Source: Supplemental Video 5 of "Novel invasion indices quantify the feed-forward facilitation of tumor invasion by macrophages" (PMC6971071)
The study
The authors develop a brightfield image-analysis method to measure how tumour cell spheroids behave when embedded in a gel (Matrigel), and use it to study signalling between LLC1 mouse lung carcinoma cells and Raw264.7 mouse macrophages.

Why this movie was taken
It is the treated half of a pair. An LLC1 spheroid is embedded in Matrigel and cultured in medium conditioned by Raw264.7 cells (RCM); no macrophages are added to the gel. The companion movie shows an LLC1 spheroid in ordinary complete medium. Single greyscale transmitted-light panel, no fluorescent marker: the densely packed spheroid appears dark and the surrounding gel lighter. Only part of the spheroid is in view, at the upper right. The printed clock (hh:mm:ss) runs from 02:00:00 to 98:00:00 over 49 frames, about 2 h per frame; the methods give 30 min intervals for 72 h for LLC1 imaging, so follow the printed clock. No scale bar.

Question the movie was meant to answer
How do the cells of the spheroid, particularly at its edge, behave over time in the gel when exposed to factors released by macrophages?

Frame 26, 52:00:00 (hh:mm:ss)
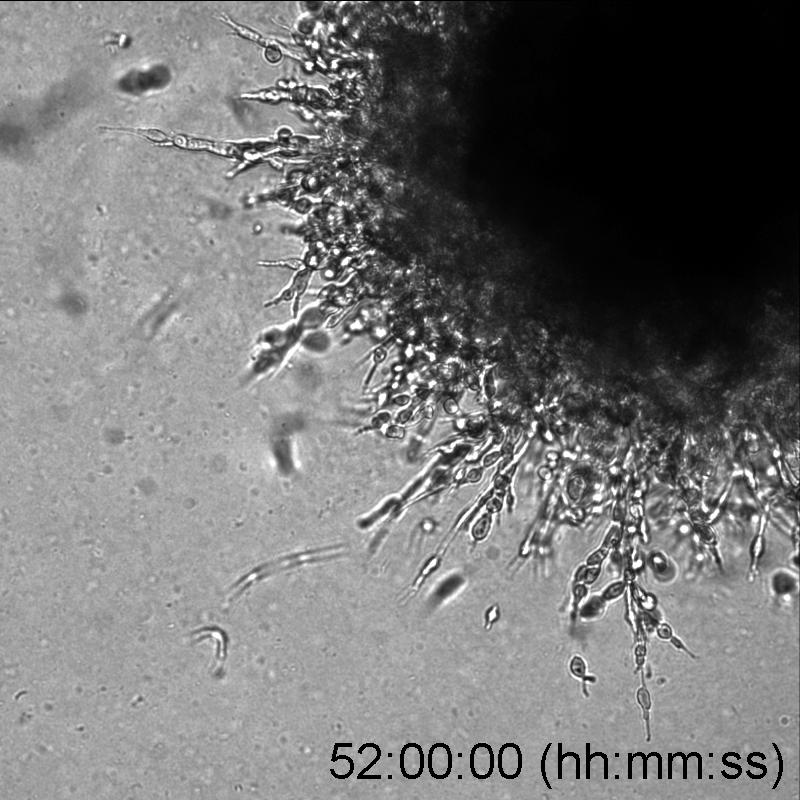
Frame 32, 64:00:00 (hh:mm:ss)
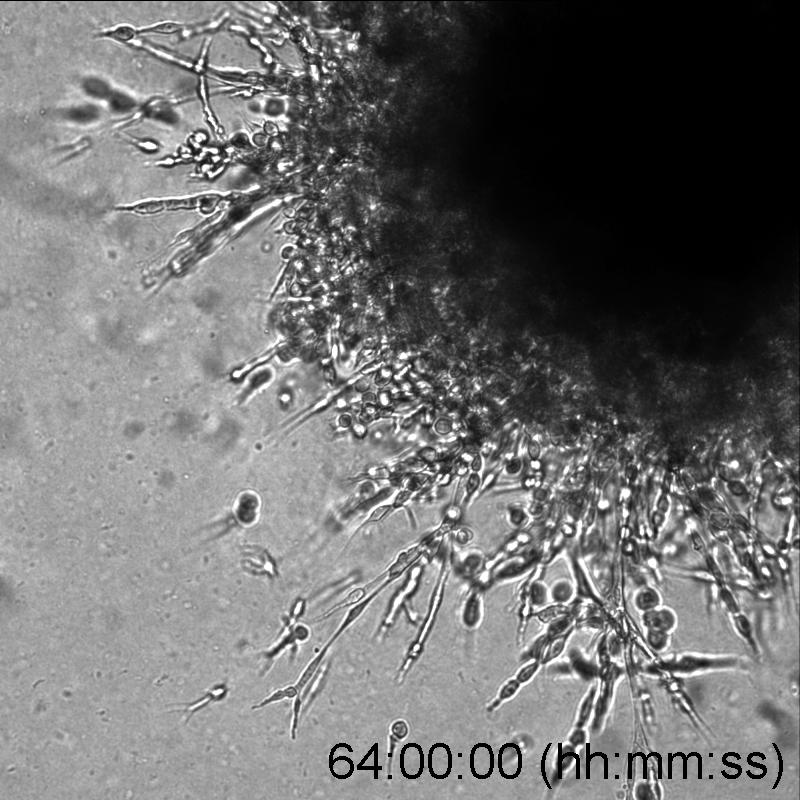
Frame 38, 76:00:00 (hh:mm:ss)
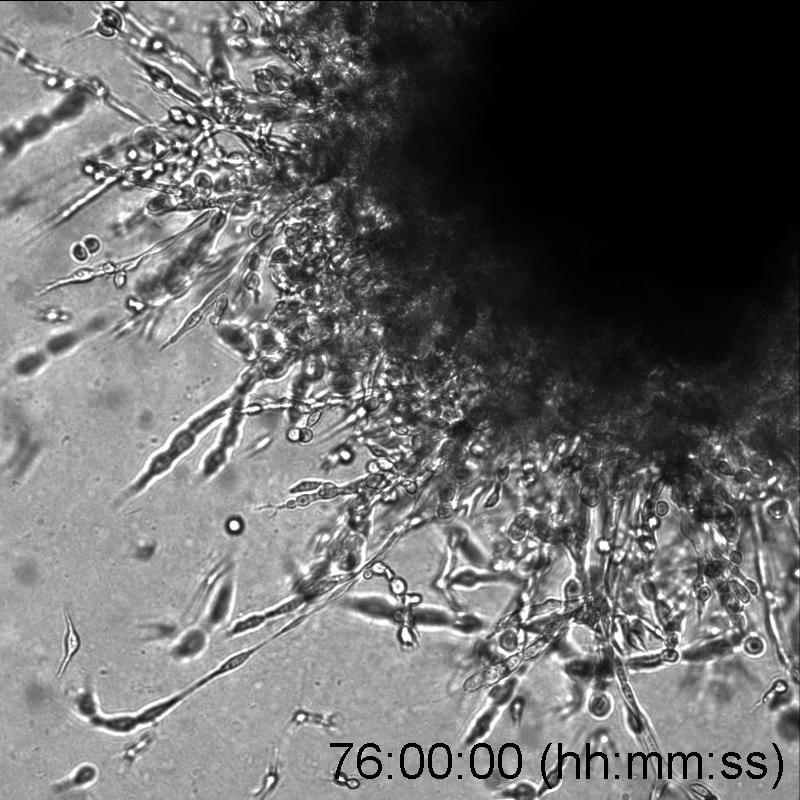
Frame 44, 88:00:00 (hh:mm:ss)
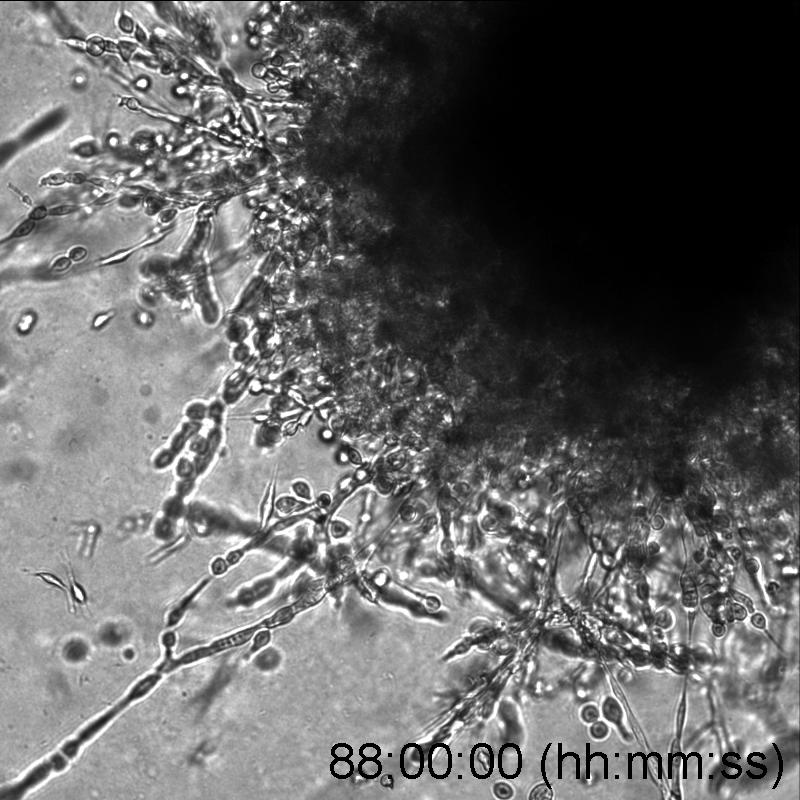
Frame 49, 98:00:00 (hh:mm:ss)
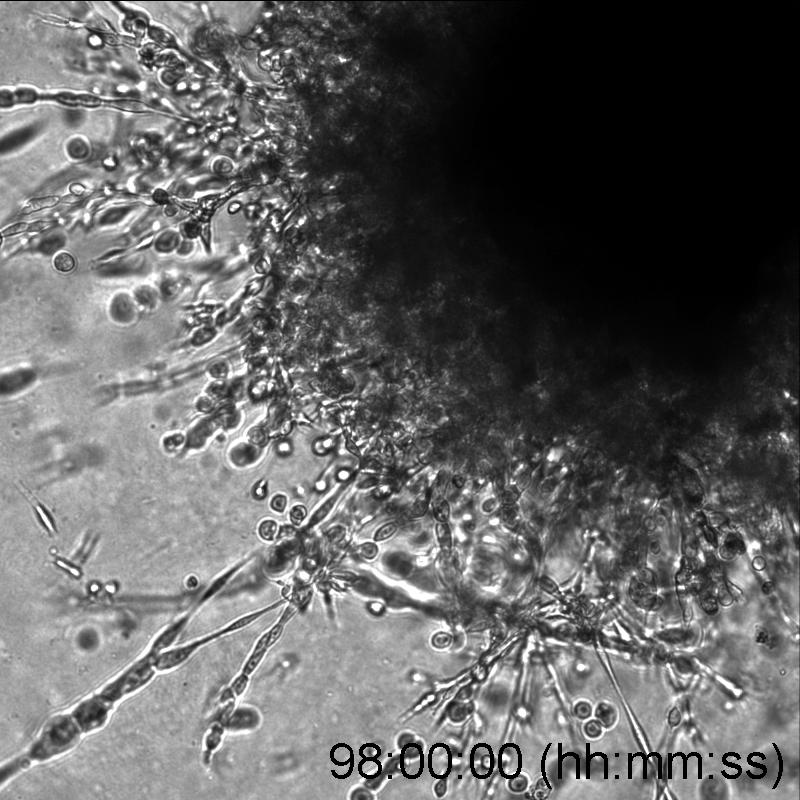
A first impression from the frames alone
A multicellular strand breaks and rejoins twice, and its first break precedes a change of direction. Seen: at 76 h the strand ends in a hook. At 78 h the outer part is a detached Y-shaped group with a new outward-pointing arm, and by 80 h the strand is continuous and runs straight outward. It is interrupted again at 86 h, with a rounded end at the gap, and continuous at 88 h. Inference: leaders may pull harder than the junctions can hold, and both sides re-adhere along the same track. Breakage may also let a strand abandon a turned tip for a new direction. Out-of-plane displacement could mimic a gap.

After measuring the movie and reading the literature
Invading cell strand breaks, then rejoins
In one spheroid, a chain of lung cancer cells invading a gel came apart and rejoined at least twice within one to two hours each, and its turn in a new direction had already begun before the break that was thought to cause it.

What could not be tested comes first: there are no z-stacks, membrane labels, force maps or independent spheroids, so the cause of breakage is open. Everything rests on one strand in one spheroid.

Both reported breaks are there. In the main movie the strand is hooked at 76 h, split at 78 h, continuous at 80-84 h, split with a rounded end at 86 h and continuous at 88 h. Video 6 shows the same strand every 15 minutes, with a clock 2 h behind; times below are Video 6 times.

The first gap opens at 75:15-75:30 and widens to about 43 px as the outer Y-shaped group moves away. The inner end barely recoils. By eye a thin process bridges it from about 76:45, although the kymograph threshold does not register that thread. The second opens at 83:45, reaches 31 px at 84:15 and is nearly closed by 85:45. Ends are sharp, the gel does not shift and no frames repeat. A faint line in the first gap suggests a channel or tether; for the second, the control was contaminated and the line is not established. Two less certain gaps (77:45; 80:15-81:15) suggest that 'twice' is an undercount.

The proposed role in steering does not hold for this break. The outward arm is visible at 74:15, about an hour before it. A cell had, however, detached ahead at 73:15-73:45, so an earlier detachment did precede the turn. The arm runs roughly parallel to that cell's path, several pixels off at first, and joins it by 78:00. Track-following is possible but not shown.

Breakage has no single visible cause. The first gap looks like outer cells leaving slower followers. At the second, the inner cell becomes a sphere, appears to divide and its products bridge the gap. This fits division-linked breakage at 1 of 4 gaps, but the gap is seen one frame before the sphere, and other rounded cells nearby caused no new break.

The paper shows this event in Video 6 and says cells in this medium detach and move within channels, but describes no breaking and rejoining of strands; Figs 6, 7 and S3 plot areas. The nearest paper opened models strand rupture but leaves out reattachment and division. The result is a modest new case of known strand rupture. Counting gaps with and without an adjacent division across many labelled strands would decide the cause.

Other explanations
1. Out-of-plane displacement: predicts blurred ends; ends are sharp and move steadily at both main gaps. 0.07 for these; higher for the outer-tip gap at 80:15.
2. Thin tether persists, so at least one gap is extreme stretching: fits the faint line in gap 1; a gel track or retraction fibre looks the same. 0.35; not decidable in brightfield.
3. Junction failure under leader traction as main cause of both: break 2 opening on both sides fits, small recoil at break 1 does not. 0.3; needs strain maps, not available.
4. Mitotic rounding as general cause: division-like sequence at 1 of 4 gaps, none at break 1. Rejected as general; 0.35 for break 2. A chance test needs a full count of divisions and gaps over many strands, not done.
5. Break 1 causes the turn: contradicted by order (arm 74:15, gap 75:15-75:30). 0.05.
6. Drift, splicing or duplicate frames: excluded.

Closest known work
Nearest: PMC12410839 (opened, passages): cells dissociating from a collectively invading strand in microchannels. Same: strand rupture at the front. Differs: reattachment is explicitly not considered and division is left out of the model. What is left as new: rejoining of a ruptured strand in a gel, timed at 15 min, and one rupture with a division-like event beside it.
PMC11348062 (opened, passages): cells in invading strands move to the tip before dividing. The passages read do not describe gaps.
PMC9184589 (opened, passages): tumour-associated macrophages promote detachment of cohesive clusters. The passages read give no rejoining.
PMC10104879 (abstract only): mitotic cells reduce matrix adhesion but strengthen adhesion to neighbours, which speaks partly against division breaking a strand.
PMC7614879 (abstract only): mitotic rounding and respreading in Ras cells.
PMC6971071 (opened): source paper.

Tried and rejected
Drift, repeated frames and defocus for the two main gaps. Break 1 before turn (arm first). Mitosis at break 1 (no rounded cell). Division as general cause (1 of 4 gaps). Residual-track contrast: supportive for gap 1, not established for gap 2 because one control frame was contaminated. Exact path-sharing between arm and pioneer cell: not shown. Kymograph closure of gap 1: not obtained, closure is by eye. Control comparison: uninformative. Nine literature searches plus one on division found no report of break-and-rejoin in an invading strand; weak evidence of absence. Not run: systematic count of divisions and gaps, and scoring of Video 7.

